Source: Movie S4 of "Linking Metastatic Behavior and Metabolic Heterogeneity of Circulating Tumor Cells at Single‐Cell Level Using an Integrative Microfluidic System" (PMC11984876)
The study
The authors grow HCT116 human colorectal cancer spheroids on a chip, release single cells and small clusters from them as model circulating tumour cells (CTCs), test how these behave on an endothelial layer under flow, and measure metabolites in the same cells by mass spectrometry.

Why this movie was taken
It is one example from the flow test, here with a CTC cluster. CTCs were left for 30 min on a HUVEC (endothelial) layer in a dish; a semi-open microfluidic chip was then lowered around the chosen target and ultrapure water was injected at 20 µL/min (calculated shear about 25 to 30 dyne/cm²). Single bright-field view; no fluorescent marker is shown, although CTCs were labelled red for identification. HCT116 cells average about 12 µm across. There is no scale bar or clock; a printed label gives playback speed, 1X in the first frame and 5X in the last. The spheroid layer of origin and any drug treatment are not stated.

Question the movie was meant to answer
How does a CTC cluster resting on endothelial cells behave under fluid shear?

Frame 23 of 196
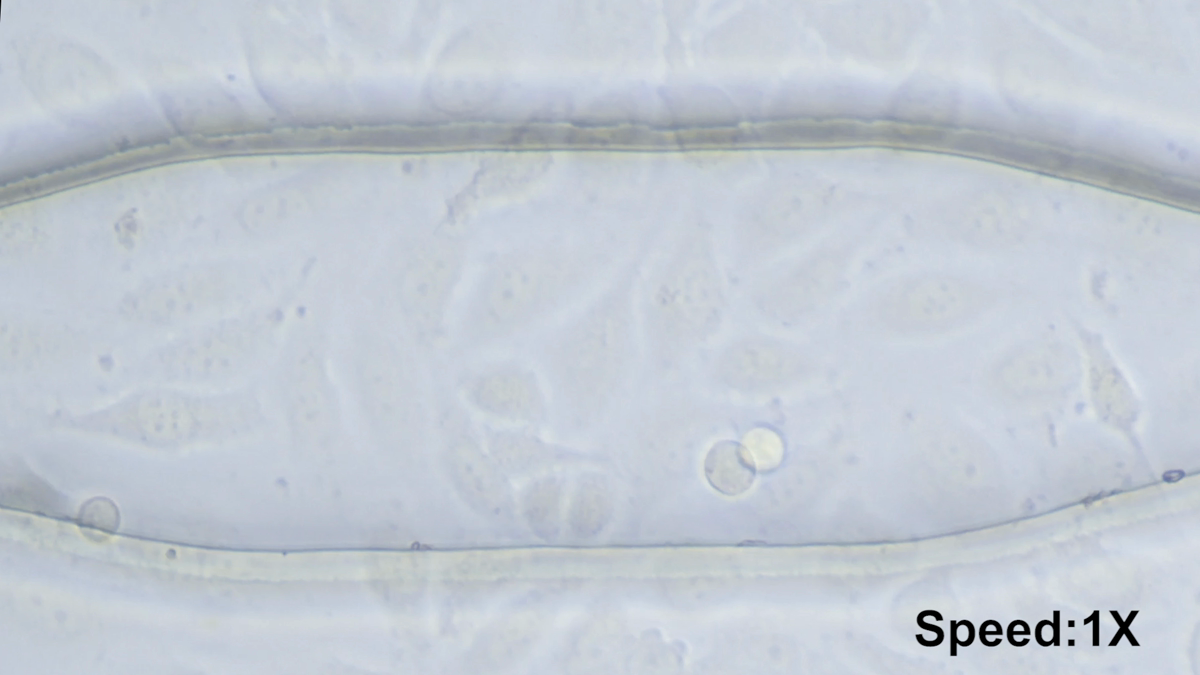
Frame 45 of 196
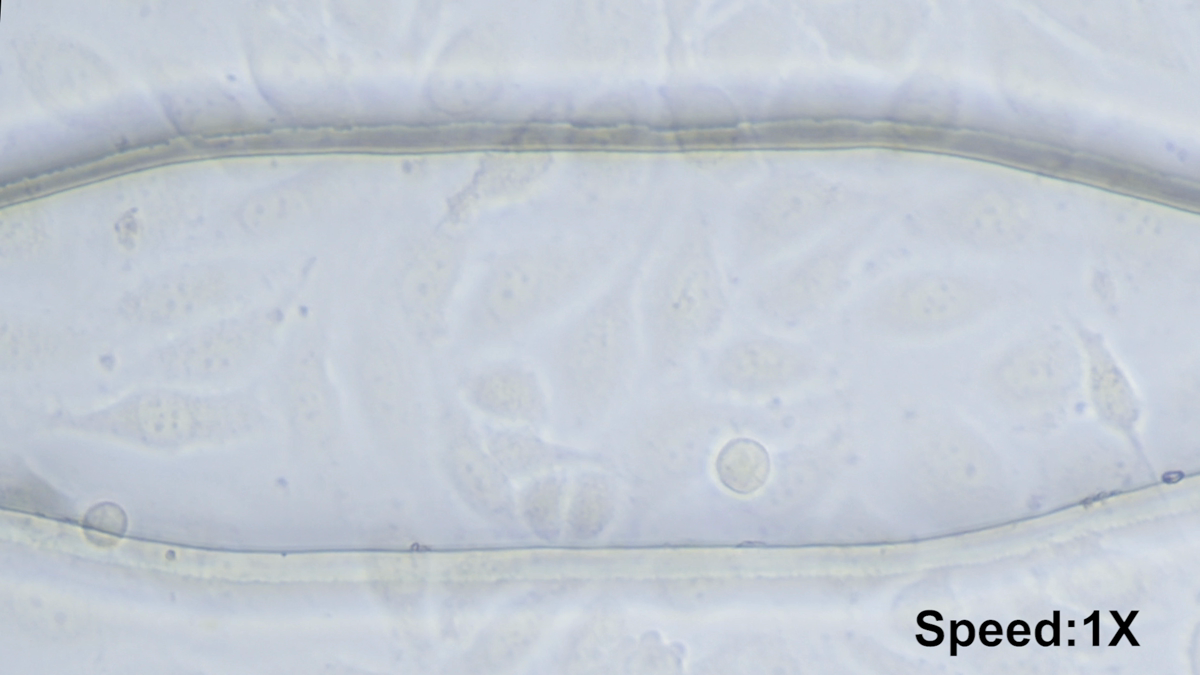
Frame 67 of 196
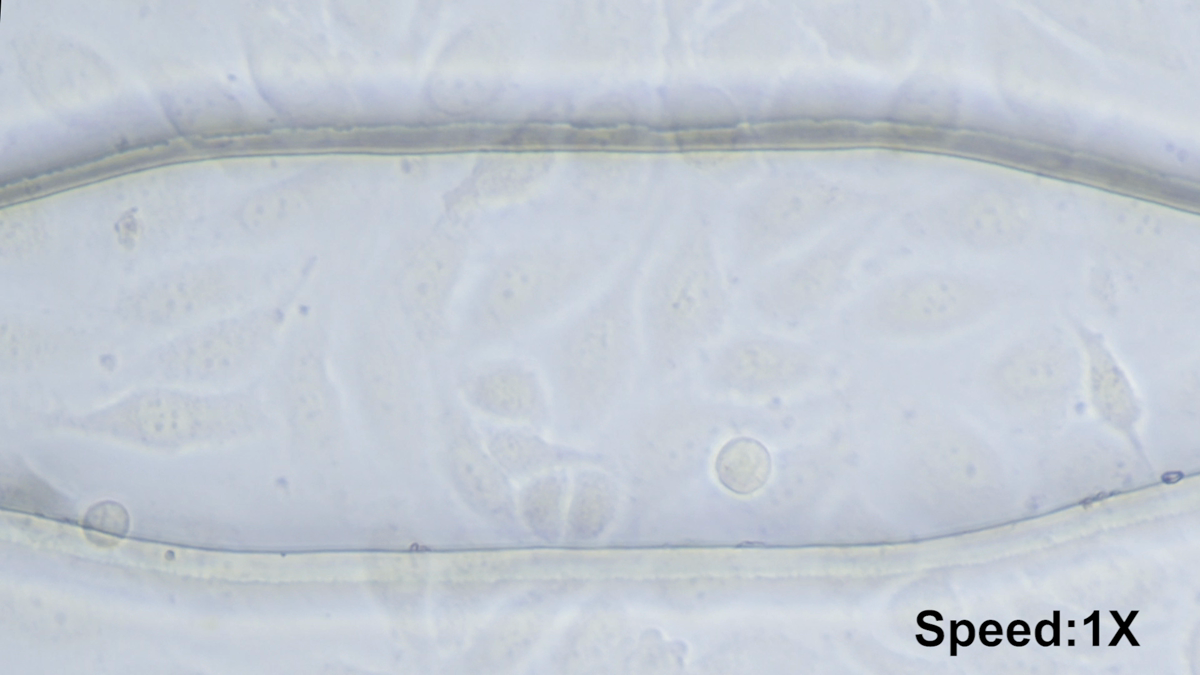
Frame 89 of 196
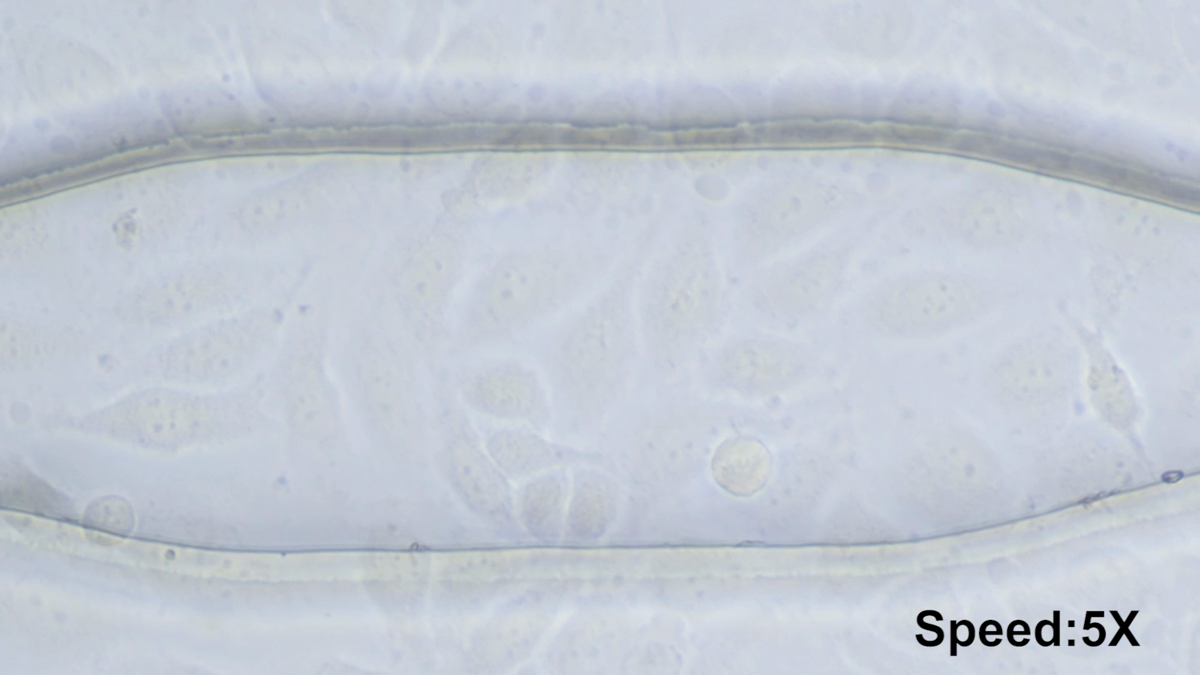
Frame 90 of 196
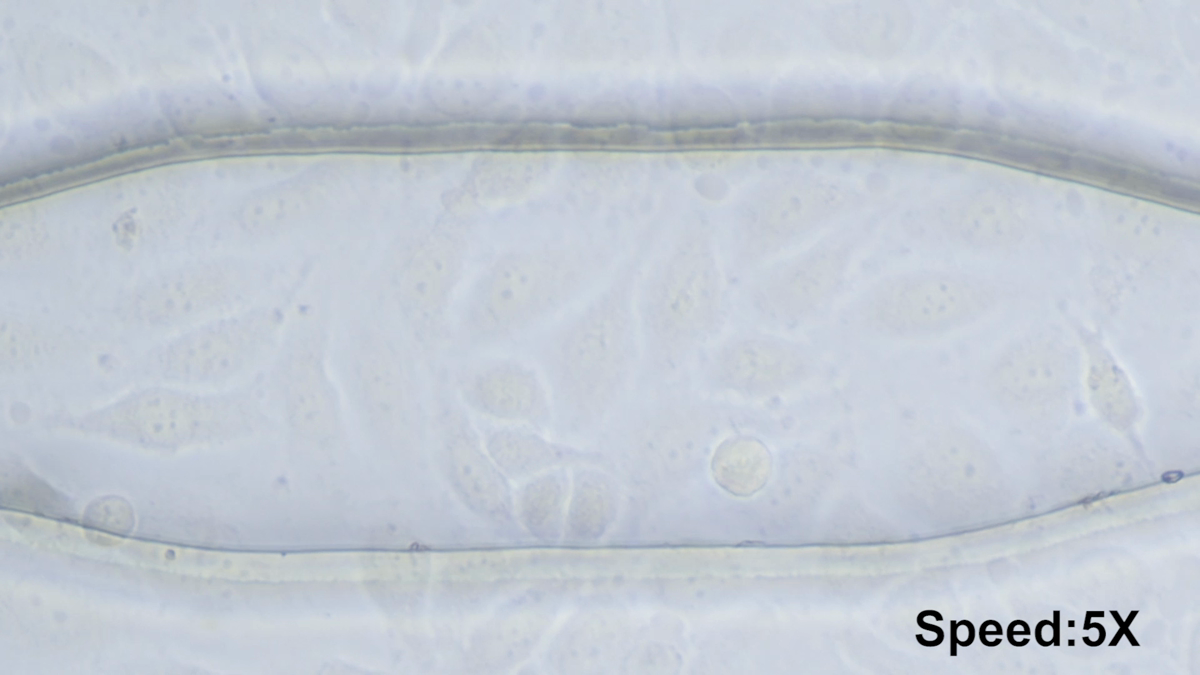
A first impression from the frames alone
The cluster pivots like a weathervane, then breaks at the cell–cell contact; the anchored cell lurches downstream instead of recoiling. Seen: the brighter cell starts partly over its partner, swings to lie side by side along the channel axis, and is gone between frames 38 and 39. The partner is drawn the same way before the loss and moves further as the contact fails, settling about a quarter of a width from its start. Inference: a perched cell pivots on a small contact until that contact is loaded in tension. Losing a pulling partner should unload the anchor, so the absence of recoil suggests some of its endothelial bonds had already slipped or that a flow surge struck both cells at once. The cell at the wall shifts in the same step, which favours a surge. The cluster therefore fails as two adhesions in series, and the cell with endothelial contact survives.

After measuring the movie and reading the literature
Flow splits a tumour-cell pair; partner holds on
In one movie of one two-cell tumour cluster, the upper cell tips off its partner and is swept away while the partner shifts about a quarter of its width and stops without springing back; some other objects in the channel shift downstream at the same time, so rising flow is a likely but untested cause.

What could not be tested comes first: flow was not measured, there is no side view or adhesion blockade, and only one doublet splits in the five movies, of which two show clusters. What follows describes one event.

It is real. One bright tumour cell lies partly over its partner. Within 13 frames it tips down and swings until the pair lies almost along the channel: 32 to 11 degrees, centre distance 35.5 to 51 px. The initial overlap and the loss of its bright look suggest that much of this is a fall from the perch, not only a turn in the plane (inference). At frames 36-38 a bright gap separates the cells and the distance exceeds the radii by about 3.5 px. At frame 39 the cell is gone, with a small residue that is absent by 41. This fits failure at the cell-cell contact better than lysis.

The partner moves 12.2 px, 24% of its diameter, about 39% of it before the loss and about 2 px after frame 39, and does not return by more than about 0.3 px.

Why no recoil? The cell at the wall, with no partner, steps at the same time. Among spots chosen only from frame 23, 10 of 65 in the channel lie over 1 px downstream by frame 39 and none upstream, and the motion has ended by frames 41-45. Walls and mid-field endothelium hardly move. In Movie S3 an intact cluster jumps about 19 px and falls back to about 9.5 px, so recoil can be seen here. I favour rising flow at the start of injection, about 65%.

Evidence against: 55 of 65 spots barely move; 3 of 26 spots outside the channel also shift, so inside and outside are not separated; and one outside object moves upstream and back. My first three small objects had been picked because they moved and no longer count. A pull from the partner remains possible as a contributor: the retained cell starts to move as the pair reaches full length. Rolling is inferred from changed marks inside the cell. Osmotic loosening is not excluded, although the retained cell is no larger by frame 45.

"Two adhesions in series" can hold only if the lost cell had no endothelial hold of its own; a bottom view cannot tell.

The paper names the outcome cluster segregation, prints this doublet perched, side by side and separated in Fig 3F(g), and says more adhesive portions may stay. Fig 1 adds nothing on splitting. Cluster break-up under flow is known elsewhere. What is left as new is small: the tipping geometry, the step timing and the missing recoil in a single pair.

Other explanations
1. Partner pull slipped the retained cell's endothelial bonds: contributing about 40%, sole cause about 10%. For: it starts to move as the pair reaches full length (frame 34), and moves more than any well-tracked spot. Against: the wall cell has no partner and steps too; the cell moves on after the loss.
2. Endothelial layer shift or vibration carried the cells (about 12%): for, the outside movers (3 of 26); against, a 12 px move beside HUVECs that move 0.3 px in x. Rigid stage or chip motion alone: <2%.
3. Lost cell burst in place (about 3%): small residue at frame 39, none by 41; it was already drawing away.
4. Osmotic loosening by ultrapure water (about 10% as contributor): the retained cell is not larger by frame 45, but the wall cell's fitted radius rises slightly (18.2 to 18.6, 19.2 at 45), which does not rule this out. Large swelling comes later (radius 32 px by frame 110).
5. The lost cell also had its own weak endothelial contact (about 20%): bottom view cannot tell.
6. Fast recoil hidden inside one camera interval (about 10%).

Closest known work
PMC11984876 (source, opened): nearest; same event and outcome printed. Left as new: the tip geometry, step timing and missing recoil in this 1 doublet.
PMC13197843 (opened, passages): two-cell clusters stay intact or dissociate in capillary bifurcations; same splitting, but not one cell held on endothelium.
PMC7808575 (opened, passages): clusters disaggregate more at higher wall shear over 6 h; circulating clusters, bulk readout.
PMC4928115 (opened, passages): rolling neutrophils jump forward when a restraining tether breaks; here the lost link is to a downstream partner.
PMC6481720 (opened, passages): flow on one cell of a doublet loads the junction; doublet held in an aperture, no endothelium.
PMC3281875 (abstract only): side-view flow around tumour cells and leukocytes on endothelium.

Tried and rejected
The three small objects I first cited, (305,310), (1035,505), (1103,287), were picked from the 38-39 difference image and so were chosen because they moved; they are replaced as evidence by the spots chosen from frame 23 alone. That test weakened the surge claim, which I lowered from 80% to 65%. Spots near the chip walls (53) slide along the edge in x and are not informative. The left HUVEC template moved 4.1 px at frame 39 and up to 7.9 px, returning near 0 by frame 89: it may be shear or texture change under refocusing; not relied on. The (680,302) object and chip mark gave erratic matches. Circle fits on the halo and on a wrong rim (lost cell) were discarded for a check. Template tracking of the wall cell followed the chip edge and was replaced by arc fits.

